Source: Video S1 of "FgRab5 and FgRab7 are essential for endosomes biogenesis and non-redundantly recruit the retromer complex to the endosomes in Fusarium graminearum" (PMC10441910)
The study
The authors work on Fusarium graminearum, the fungus that causes Fusarium head blight of wheat. They ask how the retromer complex, which sorts and returns membrane proteins inside the cell, relates to the fungus's Rab GTPases. They express GFP-tagged retromer subunits in the wild-type strain PH-1 and in Rab gene deletion mutants and image them live.

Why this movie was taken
It films FgVps17-GFP, a tagged sorting nexin subunit of retromer, in a hypha. The caption does not name the strain; it is most likely the wild-type PH-1 control, since the companion movies of the same protein name their deletion mutants. Green is FgVps17-GFP, the only marker shown. Single panel, laser confocal time-lapse (Nikon A1); the paper says images are from a single focal plane unless noted otherwise. 58 frames, about 1 s apart; the printed clock runs from 0 to 57.8 s. Scale bar 10 µm.

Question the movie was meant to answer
How is FgVps17-GFP distributed in the hypha, and does that distribution change over about a minute?

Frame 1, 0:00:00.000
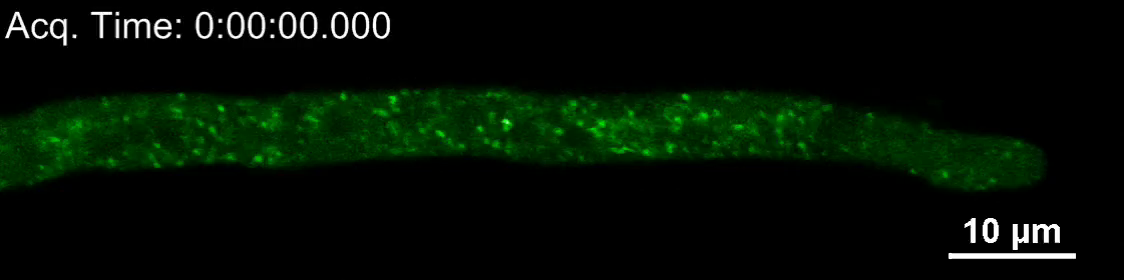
The hypha is holding much of its FgVps17 on many separate membrane compartments, most likely endosomes, with the rest spread through the cytosol. Vps17 is a sorting nexin. In yeast it pairs with Vps5, binds the lipid PI3P and curved membrane through its PX and BAR domains, and works with the Vps35-Vps26-Vps29 trimer to pack receptors such as Vps10 into tubules that return to the Golgi, sparing them from the vacuole. Rab GTPases, notably the Rab7 homologue Ypt7, help recruit the trimer in other systems, which is why the authors compare Rab mutants with a hypha like this one, probably wild type.

Dozens of FgVps17-GFP puncta, mostly a micrometre or less across, lie both in the hyphal interior and along the cortex. They are dense through the subapical cell body and sparser and dimmer in the last 15 µm or so before the rounded tip, where small ones sit near the edge. The weaker haze between them fits a cytosolic pool able to exchange with membranes, and the darker gaps are probably vacuoles or nuclei that exclude the protein. A few puncta are elongated, which could be tubules, neighbouring endosomes or movement during the scan. One frame cannot show which endosomes move; the next minute tests that.

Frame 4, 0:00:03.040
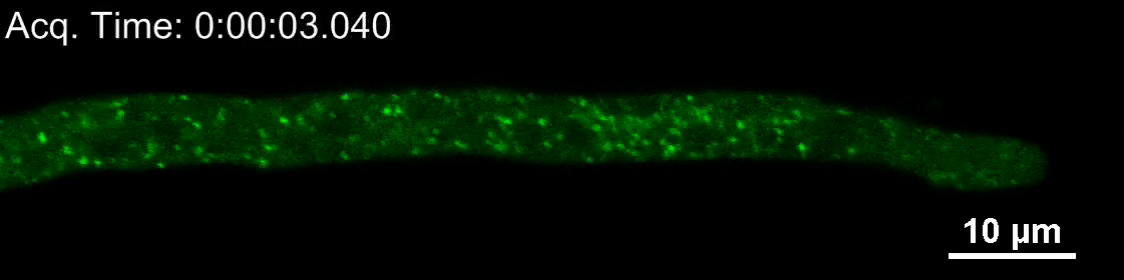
The FgVps17-bearing endosomes are in rapid motion, while the hypha's overall distribution of them holds. Within about 3 s most puncta in the subapical body can no longer be matched to their starting positions, and many change from one second to the next. A few neighbours are slower: a close pair near the cortex, midway along the hypha, shifts by only about a micrometre or less. The larger dark gaps stay roughly in place, so the puncta are not simply carried along by bulk flow of the cytoplasm.

In other filamentous fungi, kinesin-3 and dynein carry early endosomes along microtubules at around 2-3 µm/s, enough to outrun the one-second sampling here. Similar transport probably contributes, and a short row of puncta seen at 1 s could mark a shared track. Endosomes leaving the focal plane, or Vps17 exchanging with the cytosol, could also make puncta vanish. The tip stays sparsely populated, apart from a small cortical group on one side.

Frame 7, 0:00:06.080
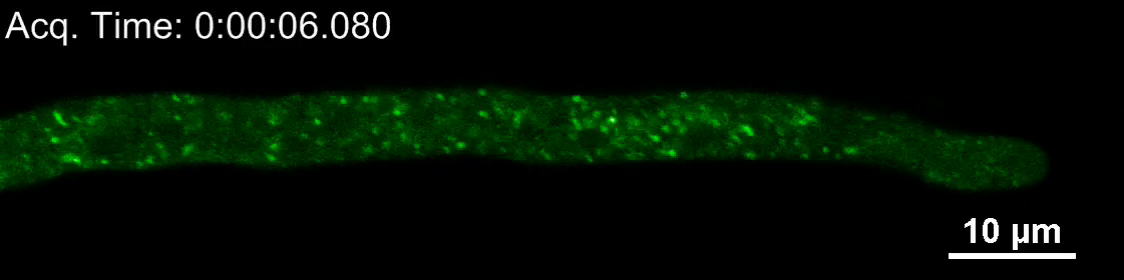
The hypha now shows two behaviours among its FgVps17 compartments: many keep moving beyond recognition each second, while a minority hold position. One punctum at the cortex and one in the interior, both in the crowded subapical region, can be followed for about 3 s with drifts of roughly a micrometre or less. The mobile ones are probably attached to motors. The slow ones may be tethered, or between runs, since in other fungi endosomes alternate runs and pauses.

Several compartments gather around a dark, round body about 2 µm across. The body itself creeps roughly 0.8 µm toward the tip over these 3 s while the hyphal outline stays put, so it is a moving organelle, much slower than the puncta that change around it. It could be a vacuole, with late endosomes nearby, or a migrating nucleus they pass around. Some signals are stretched to 1-2 µm and change shape within a second, which fits sorting tubules, though fast movement during the scan would look similar.

The tip's cortical group has dispersed; a punctum in the tip persists from 4 to 5 s, then is lost. Visits to the tip therefore look sparse and brief, within this plane.

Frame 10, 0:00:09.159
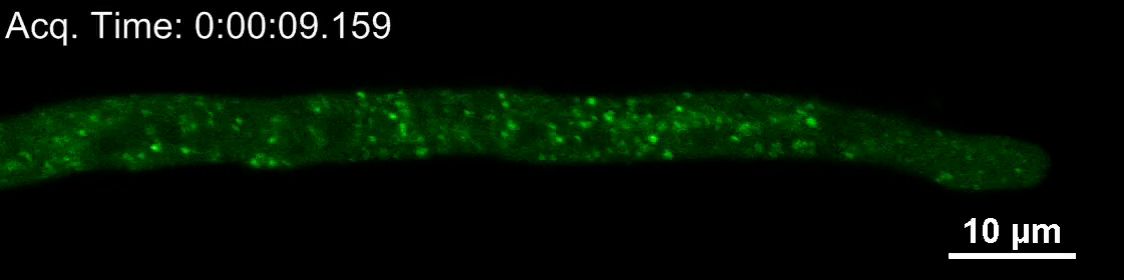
The hypha keeps its slow FgVps17 compartments in place while neighbouring ones turn over. An interior punctum midway along the subapical body can be followed through all 3 s with a drift of about half a micrometre, and one at the cortex closer to the tip barely moves. These are probably tethered, or endosomes not engaged with a motor.

Just beside the interior punctum, a compartment that looks round at 6-7 s is elongated to about 1.3 µm at 8 s and still is at 9 s, more upright. A shape lasting two frames in one place is hard to explain as scan smear, so a sorting tubule or two touching endosomes becomes more likely, though the optics cannot separate them.

A cortical group also builds up over 7-9 s farther back, by arrival or by Vps17 recruitment. At the base of the tip, small puncta lie along one cortex from 7 to 9 s, so visits there can last longer than I suggested; the apex stays sparse.

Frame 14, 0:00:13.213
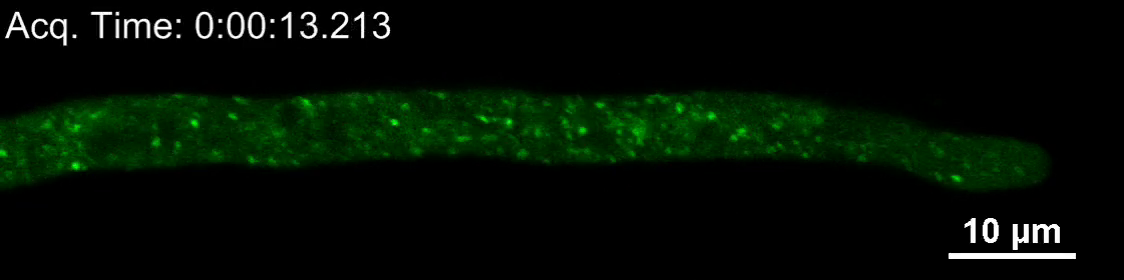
The hypha keeps part of its FgVps17 at a few lasting sites while most other compartments turn over. The cortical group that built up by 9 s leaves a punctum in the same spot that is brightest at 12 s and has lost about half its contrast at 13 s without moving. Another cortical punctum midway back shifts by about half a micrometre over 9-11 s and is gone at 12 s. The one-step loss fits a paused endosome starting a run; fading in place fits release of Vps17 or loss of focus better, so these compartments may end their stays in different ways.

At the base of the tip, the cortical site stays occupied throughout. Several small puncta spread along it at 11 s, and one brighter compartment sits there at 12 s and about 0.8 µm nearer the apex at 13 s. Clustering, fusion or a new arrival could explain this.

Farther back, a dark, round body about 1-1.5 µm wide becomes clear by 13 s with an elongated FgVps17 patch against it. It is probably a vacuole with an adjacent endosome. The apex remains sparse.

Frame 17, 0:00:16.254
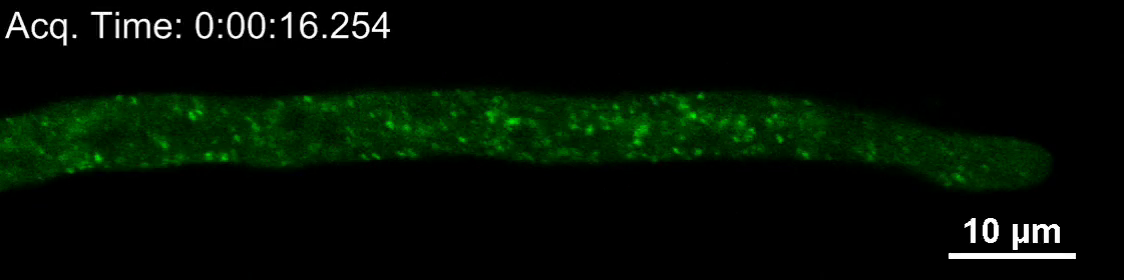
The hypha may be moving several FgVps17 compartments together, backward along the cortex. Between 15 and 16 s, a single punctum, a dimmer close pair and another punctum farther forward each seem to shift 1-2 µm away from the tip, keeping their order, while an interior punctum nearby moves under half a micrometre from 13 to 16 s. That speed suits motor transport on a shared track, probably dynein if the microtubule plus ends face the tip, but matching rests on one pair of frames.

Farther back, one bright cortical punctum holds from 13 to 14 s; at 15 and 16 s two lie there about 2 µm apart. Fission or a second arrival could explain this.

The dark body is sharpest at 14 s, nearer 2 µm wide, and blurs by 16 s as FgVps17 signals beside it change, so these contacts look brief. The tip-base site stays occupied, its bright compartment giving way to several dimmer puncta.

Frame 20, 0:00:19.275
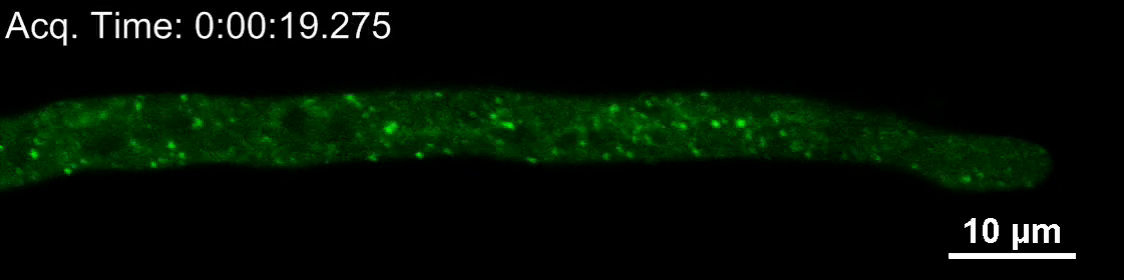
The hypha is keeping several FgVps17 compartments at interior stations, and one may be gaining membrane. Midway back, an interior punctum stays within about half a micrometre for 3 s. At 16 s another lies just over a micrometre ahead of it, and at 17 s one broader signal lies between their positions. At 18 s a smaller punctum sits beside it, and by 19 s a single brighter compartment, about a micrometre across, remains. Repeated docking or endosome fusion would fit, but so would overlap in the optics or a change in focus. Two bright sites farther forward also hold for at least 2 s.

Behind the brightening punctum, a faint line nearly 3 µm long appears at 17 s and is gone at 18 s. It could be a tubule, a row of carriers or scan smear.

The tip-base site stays occupied, and the apex gets only small puncta. The backward movement suggested at 16 s cannot be followed further, so it remains unconfirmed.

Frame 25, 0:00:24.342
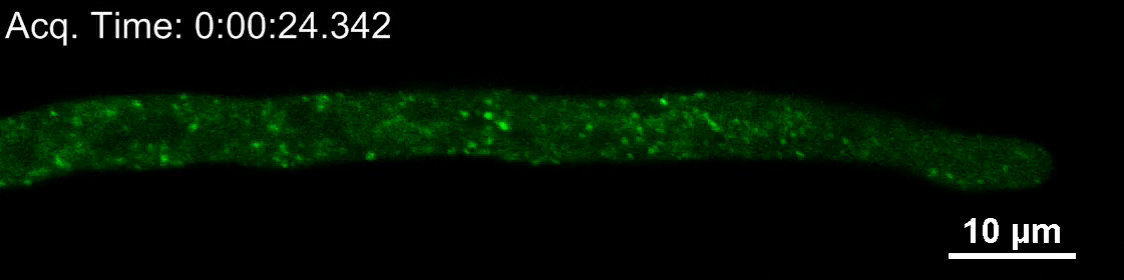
The hypha is remodelling two interior groups of FgVps17 compartments in opposite ways while a nearby endosome stays parked. The compartment that had brightened by 19 s becomes irregular at 20 s, spreads into dimmer neighbouring patches by 21-22 s, shrinks to one small bright punctum at 23 s and is gone at 24 s, leaving a faint streak. So the gain I described at 19 s was probably a transient cluster rather than lasting fusion, although Vps17 release or focus loss could also end it.

About 8 µm nearer the tip, a second group intensifies at 20-21 s, changes shape each second, and resolves into about three puncta by 24 s. It forms within a micrometre or so of a punctum that had held from 16 to 19 s, so the site may favour stopping. Repeated docking and parting of endosomes would fit; this plane cannot prove contact or fission.

One cortical punctum drifts only about 0.2-0.3 µm in 5 s, suggesting tethering, while its brightness fluctuates, perhaps from Vps17 exchange or small focal shifts. The two bright forward sites dim gradually over 21-23 s. The cortical site at the tip base keeps one distinct punctum until 22 s, close to where its bright compartment stopped at about 14 s, so a stay near the tip can last some 8 s; by 23-24 s only small puncta line that cortex.

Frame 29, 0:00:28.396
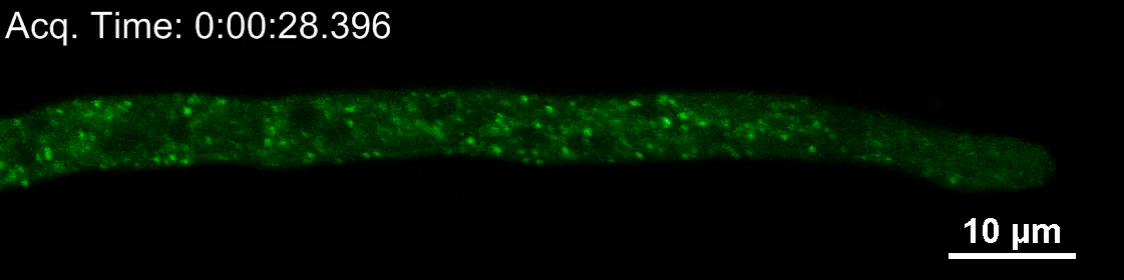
The hypha gathers FgVps17 compartments into a short cortical row far behind the tip, then lets the row loosen. Two puncta lie at this cortex at 25 s; at 26 s about three bright compartments line up over some 2-2.5 µm, largely hold at 27 s, and are dimmer and less aligned at 28 s. Endosomes queuing on a microtubule, or held at a cortical site, would fit, as would Vps17 recruitment to membranes already there.

Across the hypha, one compartment stays within about 0.3 µm from 25 to 28 s, while a neighbour appears ahead of it at 26 s and a smaller one toward the hyphal interior at 27 s. Its partners thus change faster than it moves, probably brief docking or passing traffic.

The mid-hyphal group persists, changing shape, to 27 s, but has scattered by 28 s. The tip base nearly empties at 26-27 s before one punctum shows at 28 s, so its occupancy is intermittent, not continuous as I suggested.

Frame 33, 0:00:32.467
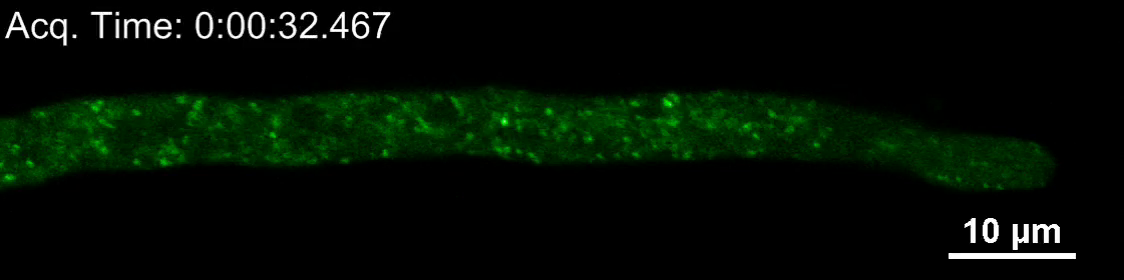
The hypha keeps a dark, round body about 2 µm wide in place behind mid-hypha while FgVps17 compartments around it change. Signal recurs on its rear flank in varied forms, from puncta to a diffuse patch, and one compact punctum appears at its forward edge at 31 s and is lost by 32 s. If the body is a vacuole, late endosomes may be making short contacts with it; if a nucleus, they may only be passing around it.

About 3-4 µm ahead, two puncta hold to within roughly half a micrometre from 28 to 30 s. The one nearer the cortex is brightest at 29 s, and both sites are dim by 31 s, again a pause of a few seconds followed by departure, FgVps17 release or focus loss.

Closer to the tip, a cortical site in the crowded region stays occupied, concentrating into one bright patch at 31 s that looks divided at 32 s, more likely regrouping than growth. Small puncta again line the tip base by 32 s, supporting intermittent visits; the apex remains sparse.

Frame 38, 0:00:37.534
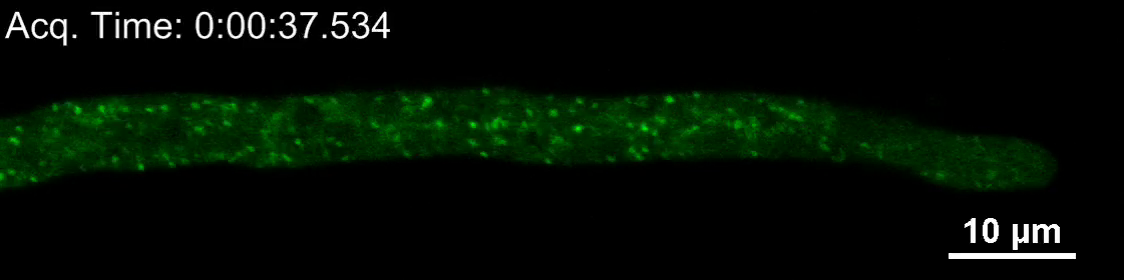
The hypha re-sorts its FgVps17 compartments between cortex and interior while its overall pattern holds. Far behind the tip, the cortex on one side carries only a few bright puncta at 32-35 s, then several at 36 s and about six in a loose row some 8 µm long at 37 s. Their positions cannot be matched between the last two frames, so whether endosomes spread along a shared cortical track, arrived in this plane separately, or recruited FgVps17 in place is unresolved.

On the opposite cortex, one punctum stays within about half a micrometre for all 5 s, probably tethered. An interior punctum nearby drifts less than a micrometre from 32 to 35 s and is lost at 36 s. Neighbouring compartments therefore differ in residence, so bulk flow cannot explain the fast turnover.

In the tip, a distinct punctum lies about 4-5 µm behind the apex from 33 to 36 s, staying within about a micrometre, with a second beside it at 35-36 s; both are dim or lost by 37 s. A visit of about 3 s thus reaches the tip's interior, not just its cortex. The apex itself now stands about 0.7 µm ahead of its position at 0 s while the bends behind have not moved, so the hypha is probably growing.

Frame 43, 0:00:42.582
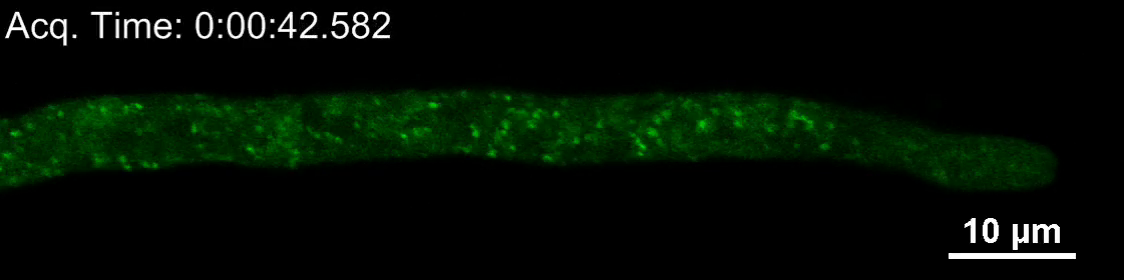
The hypha may be drawing out an FgVps17-coated tubule at the front of its crowded region. A thin, nearly straight signal about 3 µm long lies in the same place at 37-38 s, shortens to a compact patch near 2 µm at 39 s, fades, then returns as several puncta at 42 s. Holding one shape and place for two frames argues against scan smear, so a sorting tubule that retracts or breaks up would fit, as would endosomes held in a row on one track.

Farther back, the dark body behind mid-hypha stays in place while traffic passes around it. One cortical punctum at its rear shoulder holds within about half a micrometre from 38 to 41 s and is gone at 42 s, again a few seconds' pause followed by a run, FgVps17 release or focus loss. Behind the body, a diffuse patch persists throughout, perhaps small vesicles or membranes too crowded to resolve. At 42 s a thin row of puncta, about 2.5 µm long, lies on its interior side; one frame cannot tell a beaded tubule from endosomes sharing a microtubule.

The cortical row far behind the tip has dispersed, so it was transient. From 38 to 41 s puncta visit both the tip base and a region about 3-5 µm behind the apex; at 42 s the tip is almost empty of them.

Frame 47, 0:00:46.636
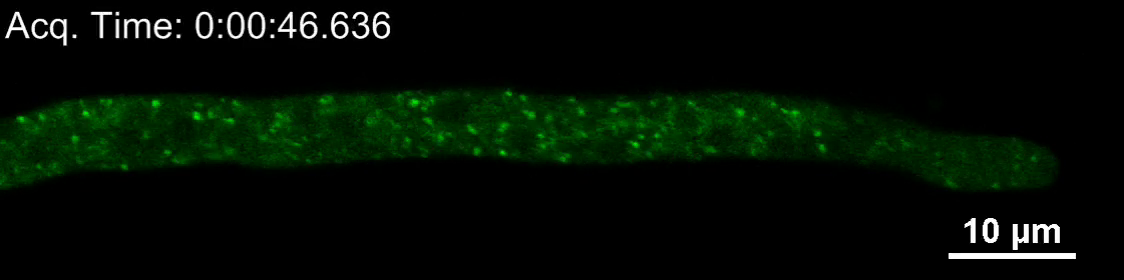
The hypha sends FgVps17 compartments back into its nearly empty tip while some subapical ones stay parked. At 43 s a distinct punctum appears about 3 µm behind the apex; at 44 s a dimmer one lies near there with smaller cortical neighbours, and only small, dim puncta remain at 45-46 s. This is probably a brief endosome visit, though Vps17 recruitment or entry into the focal plane would look similar. It shows the apical region stays accessible despite its low average occupancy.

Around mid-hypha, one cortical punctum stays within about 0.3-0.4 µm from 42 to 46 s, probably tethered. Another on the opposite cortex holds comparably to 45 s, but its match at 46 s is uncertain. Farther back in this group, a bright compartment at 44 s appears to drift about a micrometre away from the tip by 46 s. That is slower than typical endosome runs in other fungi, so brief motor engagement or tethered drift could explain it. Two dark spaces nearby, about 2 µm wide, persist through this exchange, consistent with vacuoles or nuclei that traffic passes around.

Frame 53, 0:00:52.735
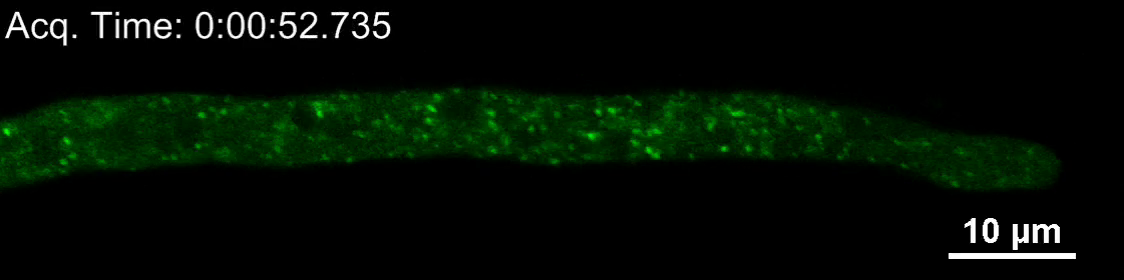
The hypha lines up FgVps17 compartments across its width, beside a dark space near mid-hypha, and holds them there for about 2 s. The puncta near this site are scattered at 46-49 s and begin to gather by 49.7 s. At 50.7 s three bright ones span about 2 µm across the hypha, and similar sites stay occupied within roughly 0.3-0.5 µm through 52.7 s, the innermost dimming. A crosswise row does not suit a shared track along the hypha. Endosomes are more likely paused at the surface of a vacuole or nucleus, or held up by it, although FgVps17 recruitment in place could look the same. The row lies at the rear edge of a dark space that has crept nearly 2 µm toward the tip since about 23 s but is almost stationary now, so these compartments meet a slowly shifting obstacle.

About 9 µm farther back, the forward shoulder of the dark body followed earlier keeps a cortical patch that changes between compact and diffuse each second. The site thus outlasts any one form, consistent with turnover of compartments or of FgVps17.

The tip receives only small, mostly dim puncta, so the subapical bias persists.

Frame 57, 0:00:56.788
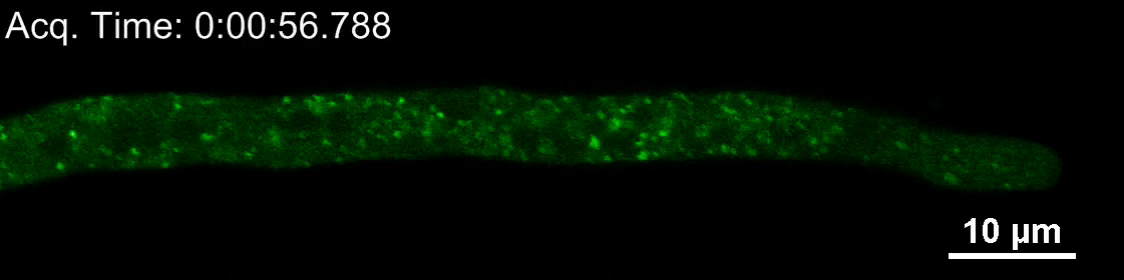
The hypha may be forming an FgVps17-coated tubule in the crowded zone behind mid-hypha. At 54.8 s a thin, oblique line about 3 µm long runs inward from near the cortex and ends at a bright punctum. At 55.8 s several puncta lie roughly along the same path, and by 56.8 s they have scattered, leaving the end punctum, which stays within about half a micrometre from 53.7 s onward. A sorting tubule breaking into carriers would fit, and so would endosomes following one another on a microtubule past a parked one. Signal along one path in two successive frames makes scan smear a weaker explanation than for lines seen in one frame only.

Nearby, two interior puncta hold for about a second and are lost at 55.8 s. The crosswise row has broken up by 53.7 s, so that arrangement was brief. The patch at the dark body's forward shoulder persists, mostly diffuse, and a group farther forward stays occupied while changing shape. The tip keeps only small, dim puncta.

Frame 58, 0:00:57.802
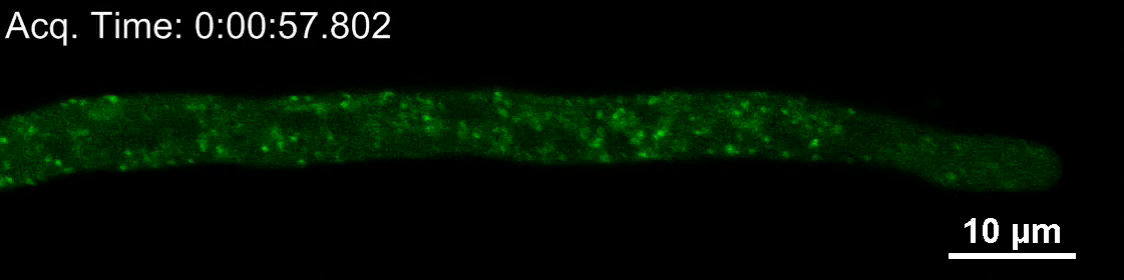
The hypha ends the minute with its FgVps17 compartments still regrouping against a largely unchanged overall distribution. Behind mid-hypha, a broad cortical patch of about 1.5 µm gives way within a second to a band some 2.5-3 µm long, parallel to the cortex, with two puncta on its outer side. Endosomes spreading along a shared track or a tubule being drawn out would fit, but so would fast movement during the scan. Beside it, one cortical and one interior punctum each shift about half a micrometre, while another interior punctum is lost; the dark space between them stays for this second, consistent with a vacuole or nucleus.

The oblique line seen at 54.8 s has not re-formed, so the tubule I suggested remains unproven. The tip base keeps one dim punctum and the apex is nearly empty. Over 58 s the apex has advanced about 1.1 µm, the front edge of the punctate zone about 1.5 µm, and several dark bodies 1.5-3 µm, while the hyphal outline behind held still. FgVps17 therefore keeps its subapical bias relative to a growing tip, while individual compartments turn over in seconds, probably through motor transport, brief tethering and exchange with the cytosol.

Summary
In this hypha, FgVps17, a sorting nexin of retromer, sits on many small compartments, most likely endosomes, over a weaker cytosolic pool. In yeast, Vps17 and its partners shape tubules that return receptors to the Golgi. From 0 s the compartments crowd the subapical body and thin out toward the tip. Most move or turn over too fast to follow at one frame per second, while a minority stay within about half a micrometre for several seconds (32-37 s, 42-46 s). Compartments also regroup briefly: an interior cluster brightens at 19 s and is gone by 24 s, a cortical row forms at 36-37 s, and a crosswise row holds at 50.7-52.7 s. At 15-16 s four cortical puncta shift 1-2 µm backward together, the clearest sign of directed transport. Beneath this fast traffic runs a slow one: the apex advances about 1.1 µm, so the hypha is probably growing, and several dark bodies, probably vacuoles or nuclei, creep 1.5-3 µm toward it while others barely move. That uneven creep is far too slow to explain the puncta by bulk flow. Motor transport, tethering and cytosolic exchange probably combine.

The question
The movie answers this clearly for overall pattern and partly for dynamics. FgVps17-GFP is punctate throughout the cortex and interior of the subapical body, with a diffuse pool and few puncta near the apex; 0, 28.4 and 57.8 s show this. That bias lasts the minute, although the tip holds more puncta at 0 s than at 42.6 or 57.8 s, perhaps partly because the signal fades by about 15-20%. Individual positions change within seconds, as at 0-3 s: within 3 s about 70% of bright puncta have no neighbour left within half a micrometre. One plane sampled each second cannot separate transport from focus loss or FgVps17 exchange, and one marker cannot identify the compartments. This movie alone cannot test Rab dependence. In the companion movies, one hypha each, the same protein is mostly diffuse without FgRab5B, and forms far fewer, weaker puncta over a stronger haze without FgRab7 or FgRab5A, which supports reading this hypha as the control. In the rice blast fungus, losing the Rab7 homologue likewise disturbs Vps17 puncta (PMC7814966).

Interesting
1. The apex advances about 1.1 µm while bends farther back hold position, and the front of the FgVps17-rich zone advances about as far, so the zone keeps its distance from the tip. Growth may rely on recycling mainly behind the apex. I am fairly sure of both advances, unsure of the link. Longer imaging with an endocytic dye and a secretory vesicle marker, in wild type and a *VPS17* mutant, would test it. Nuclear and vacuole markers would show which dark bodies migrate forward.

2. Some compartments stay parked while close neighbours move, suggesting tethering or disengagement from motors. The difference is clear, its cause unknown. Faster imaging with labelled microtubules, plus microtubule or actin depolymerisation, would test it. Photobleaching parked puncta would measure FgVps17 exchange.

3. FgVps17 signal recurs beside dark bodies (13-16, 28-32, 49-57 s). A thin signal about 3 µm long keeps its place at 37-38 s before breaking up, and an oblique line at 54.8 s is followed by puncta along its path. These could be endosome-vacuole contacts and fragmenting sorting tubules. My confidence is low. Vacuole markers, a tagged Vps10 cargo and super-resolution imaging would decide.

